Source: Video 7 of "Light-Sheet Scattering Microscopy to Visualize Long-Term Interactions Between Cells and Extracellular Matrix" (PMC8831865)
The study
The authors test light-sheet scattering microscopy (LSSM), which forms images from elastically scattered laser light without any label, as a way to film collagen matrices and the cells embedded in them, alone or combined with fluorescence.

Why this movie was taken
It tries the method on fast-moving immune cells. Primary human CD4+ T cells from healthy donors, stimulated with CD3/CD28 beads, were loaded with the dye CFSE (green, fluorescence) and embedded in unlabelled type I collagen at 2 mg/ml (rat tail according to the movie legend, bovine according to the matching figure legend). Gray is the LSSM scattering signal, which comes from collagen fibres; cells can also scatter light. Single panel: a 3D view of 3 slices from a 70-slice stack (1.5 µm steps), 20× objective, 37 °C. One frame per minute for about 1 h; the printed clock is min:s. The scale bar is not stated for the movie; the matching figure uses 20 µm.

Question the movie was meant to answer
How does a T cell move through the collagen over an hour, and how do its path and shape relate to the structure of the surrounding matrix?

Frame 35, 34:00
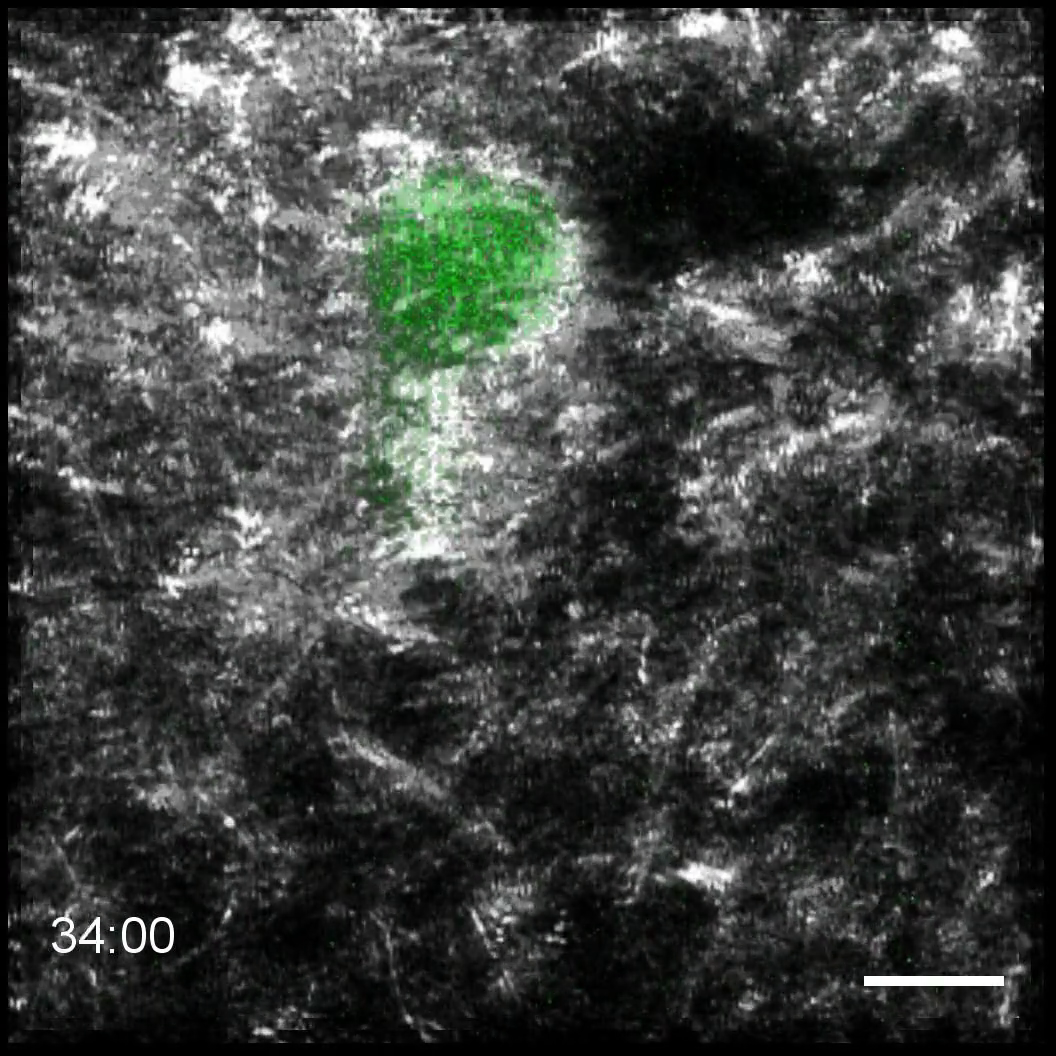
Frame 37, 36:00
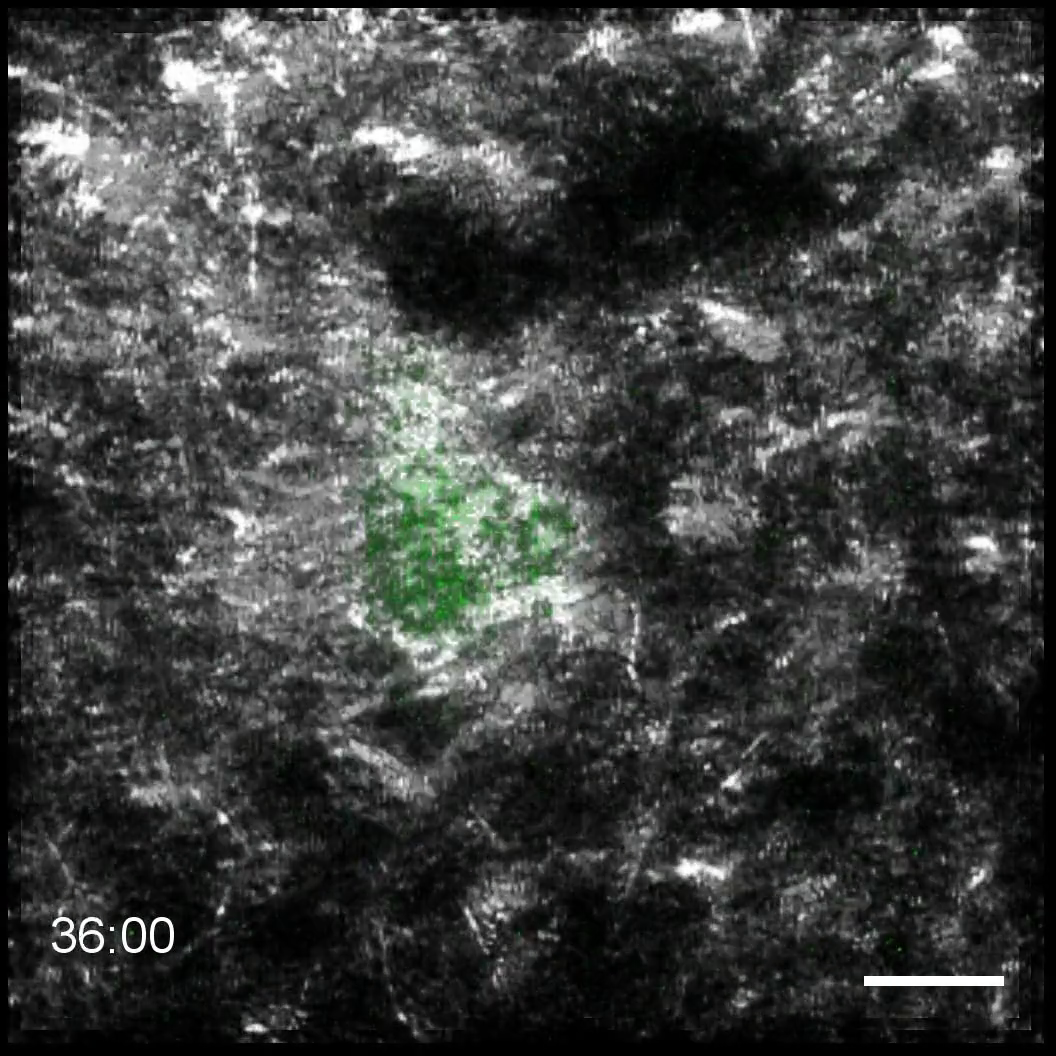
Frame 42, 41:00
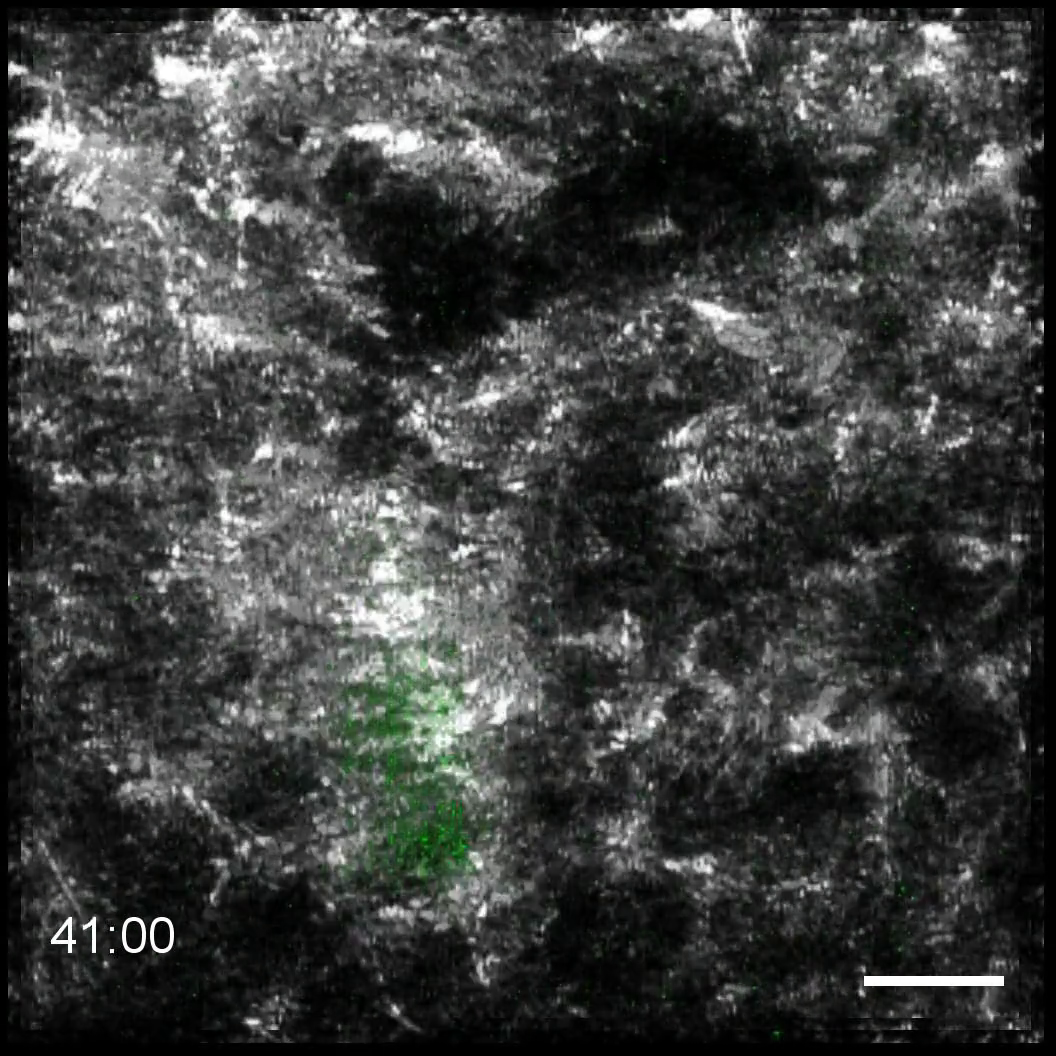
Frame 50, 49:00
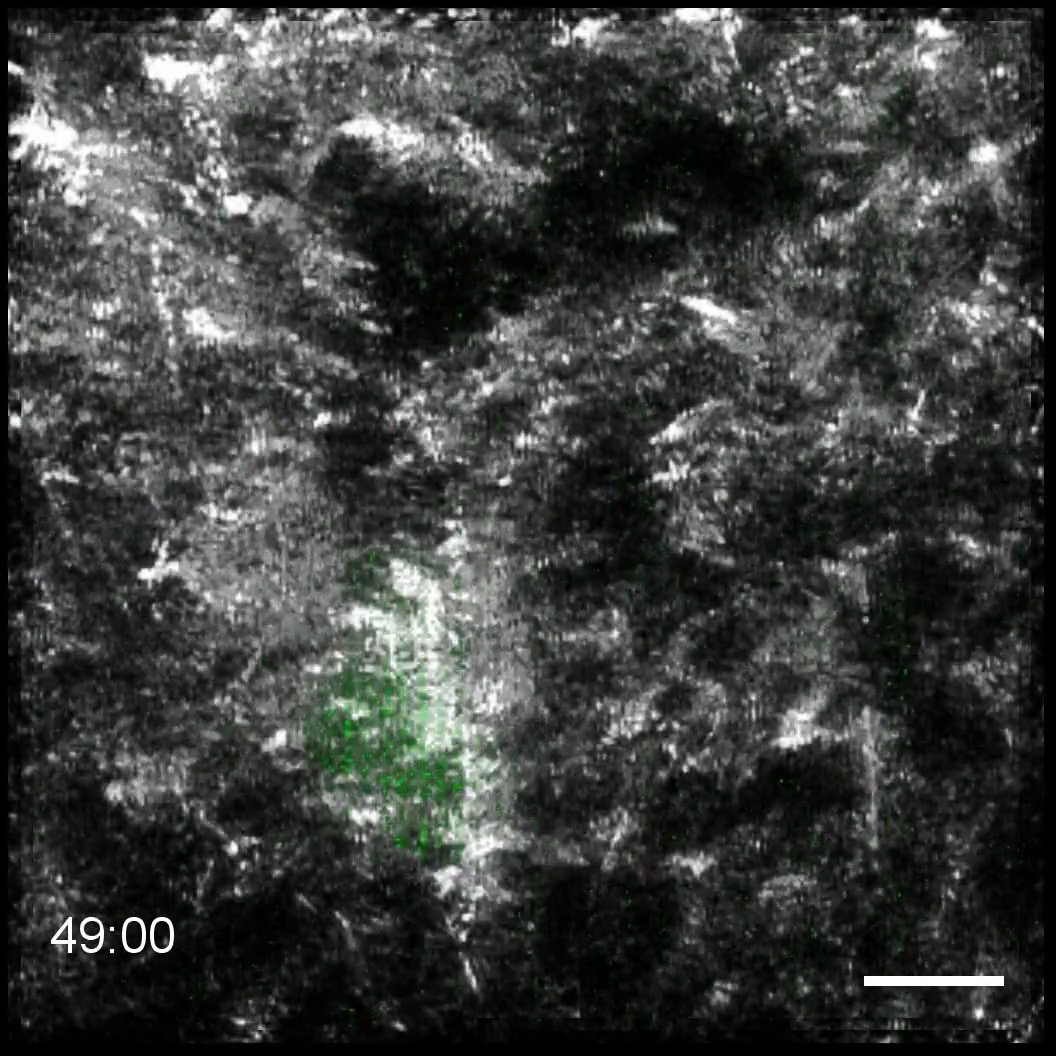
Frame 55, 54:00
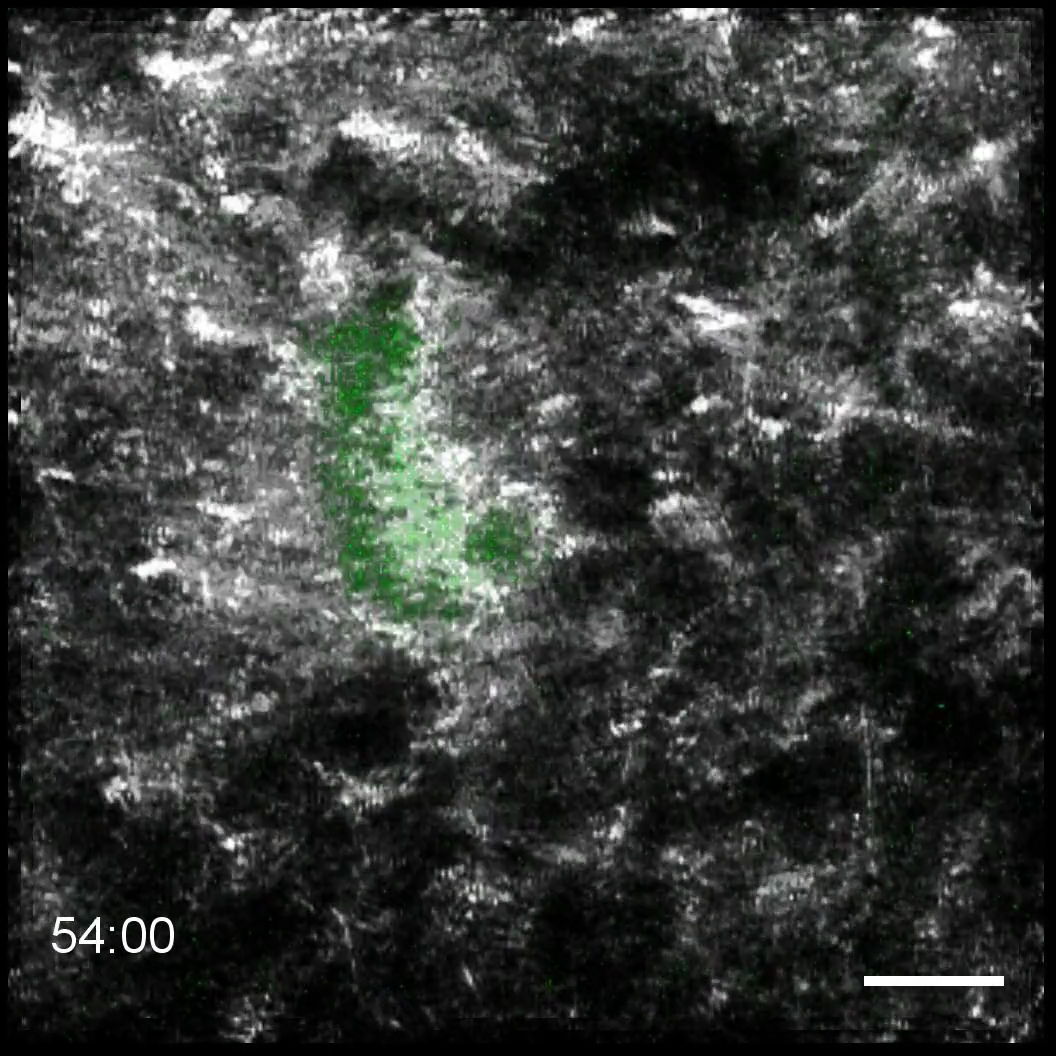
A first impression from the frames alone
The cell turns collagen into a lasting low-scattering channel, and the channel looks clearer after the second passage. Seen: after the outward trip (37:00 to 48:00) only parts of the route are dark. After the return (56:00 to 59:00) a nearly continuous dark trail links the far pocket to the hollow, while neighbouring fibres stay put. The cell is no longer level with this stretch, so its own shadow does not explain it. Known: amoeboid T cells are usually described as squeezing through existing pores with little matrix remodelling. Inference: fibres were pushed aside irreversibly or cleaved, and repeated passage may add to the effect, so one cell could condition a path for itself or others. A tilt or shift of the three displayed slices is the main alternative.

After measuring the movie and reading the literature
Crawling T cell leaves an open collagen track
In one filmed case, a T cell that squeezed sideways into collagen and came back left an emptier path behind it, which the authors already describe as the widening of an existing channel; whether the second trip added anything is not shown.

The test this claim most needs, full-depth sections before and after the cell, cannot be run: the movie shows 3 of 70 slices of one cell. The second-passage part came out null.

In Movie 7 a T cell leaves a hollow, goes sideways into denser collagen at about 34-37 min, stays in a far pocket until about 52 min, then returns. The first reader saw a dark trail and thought the cell made it, and that the second trip cleared it further.

A trail is there, in 1 of 1 cell. I registered the drifting frames and used the cell's own footprint as the mask. Scattering fell from 55.8 to 40.0, more than in any of 165 shifted placements, which overlap and span only about 8 distinct positions. The first passage alone lowered the upper stretch from 68.6 to 51.1, rank 0.007 against off-track places. The right wall brightened, and fibres crossing the route vanish or look displaced.

Several results limit this. The route was darkening before the cell arrived, beyond off-track places at y520-610 (rank 0.018) and y430-480 (rank 0.037). The pocket was already a dim gap. Two lower stretches are borderline overall (ranks 0.095 and 0.057). A pre-existing channel drifting into the shown slices therefore contributes and may be the main cause (about 30%). Widening of a partly pre-existing gap remains my best explanation (about 65%).

The second-passage claim has no support. Only one stretch was clear of the cell between trips, and it changed no more than random places (rank 0.31; 0.38). The neck became brighter. The pocket was never seen empty between trips. The trail looks continuous at the end because the cell has left it.

In Movie 8, with one CD8+ cell, 1 of 5 stretches stayed darker and 4 of 5 did not. Lasting opening is not a rule.

Seen: local loss of scattering on the route, for minutes. Untested: pushing against cleavage, permanence, and use by other cells.

The authors report the supported part. The text says the cell chose the narrower segment, expanded the channel and reversed. Figure 3D outlines a narrow branch at 0 min and an open one at 60 min. The supplement titles Movie 8 expansion of channels; its figure pages could not be opened. Figure 4 adds no channel data. The nearest other paper opened, PMC12307229, describes leukocytes pushing outward to dilate a path transiently. What is left as new is a measurement and a null result, so the interest is low.

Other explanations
(a) Depth drift brings an existing channel into the three slices. About 30% as the main cause; a contributor in any case. For: pre-entry darkening beyond nulls at y520-610 (rank 0.018) and y430-480 (rank 0.037), and loss of correlation. Against: the upper stretch fell further across the first passage than off-track places (rank 0.007), and the lower core lost log 0.88 over the later window against 0.17 earlier.
(b) Proteolytic cleavage. About 5% as the main cause; no test exists in this movie; wall brightening favours displacement.
(c) Shadow or display scaling. Under 5% as the main cause: far field dims about 17% while the lower core loses over half, and the cell is no longer level with the route.
(d) The second passage adds further opening. Compatible with (a) or widening, not exclusive; about 8%: the only clean stretch is null (ranks 0.31 and 0.38), though a small effect is not excluded.

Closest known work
PMC8831865 (source, opened): same cell, reported and drawn as expansion of an existing channel. What is left beyond it is only a registered measurement and a null result for the second passage. PMC12307229 (opened, passages): leukocytes including dendritic cells in collagen push outward with a central actin pool to dilate a path transiently; same idea of outward pushing, different cells, and the path is called transient. PMC8416057 (opened, passages around 'channel'): cytotoxic T cell migration limited by collagen density and the nucleus; no lasting track in those passages. Reference 3 of the source (not identified or opened; known only from the source's introduction): CD8+ T cells enter and expand channels and ease passage of later cells, which would cover the reader's path-conditioning idea.

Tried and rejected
Unregistered reading: rejected, large drift. Masks chosen by final darkness: biased, off-track dark areas chosen the same way also darken; replaced by cell-occupancy masks with shifted nulls. My earlier argument that the route darkens only when vacated: withdrawn, because part of the darkening precedes entry. Second-passage gain: null. Fixed-threshold width: supporting only. Movie 8 later transit: no trail. Searches on reuse of T cell tracks: nothing closer found.

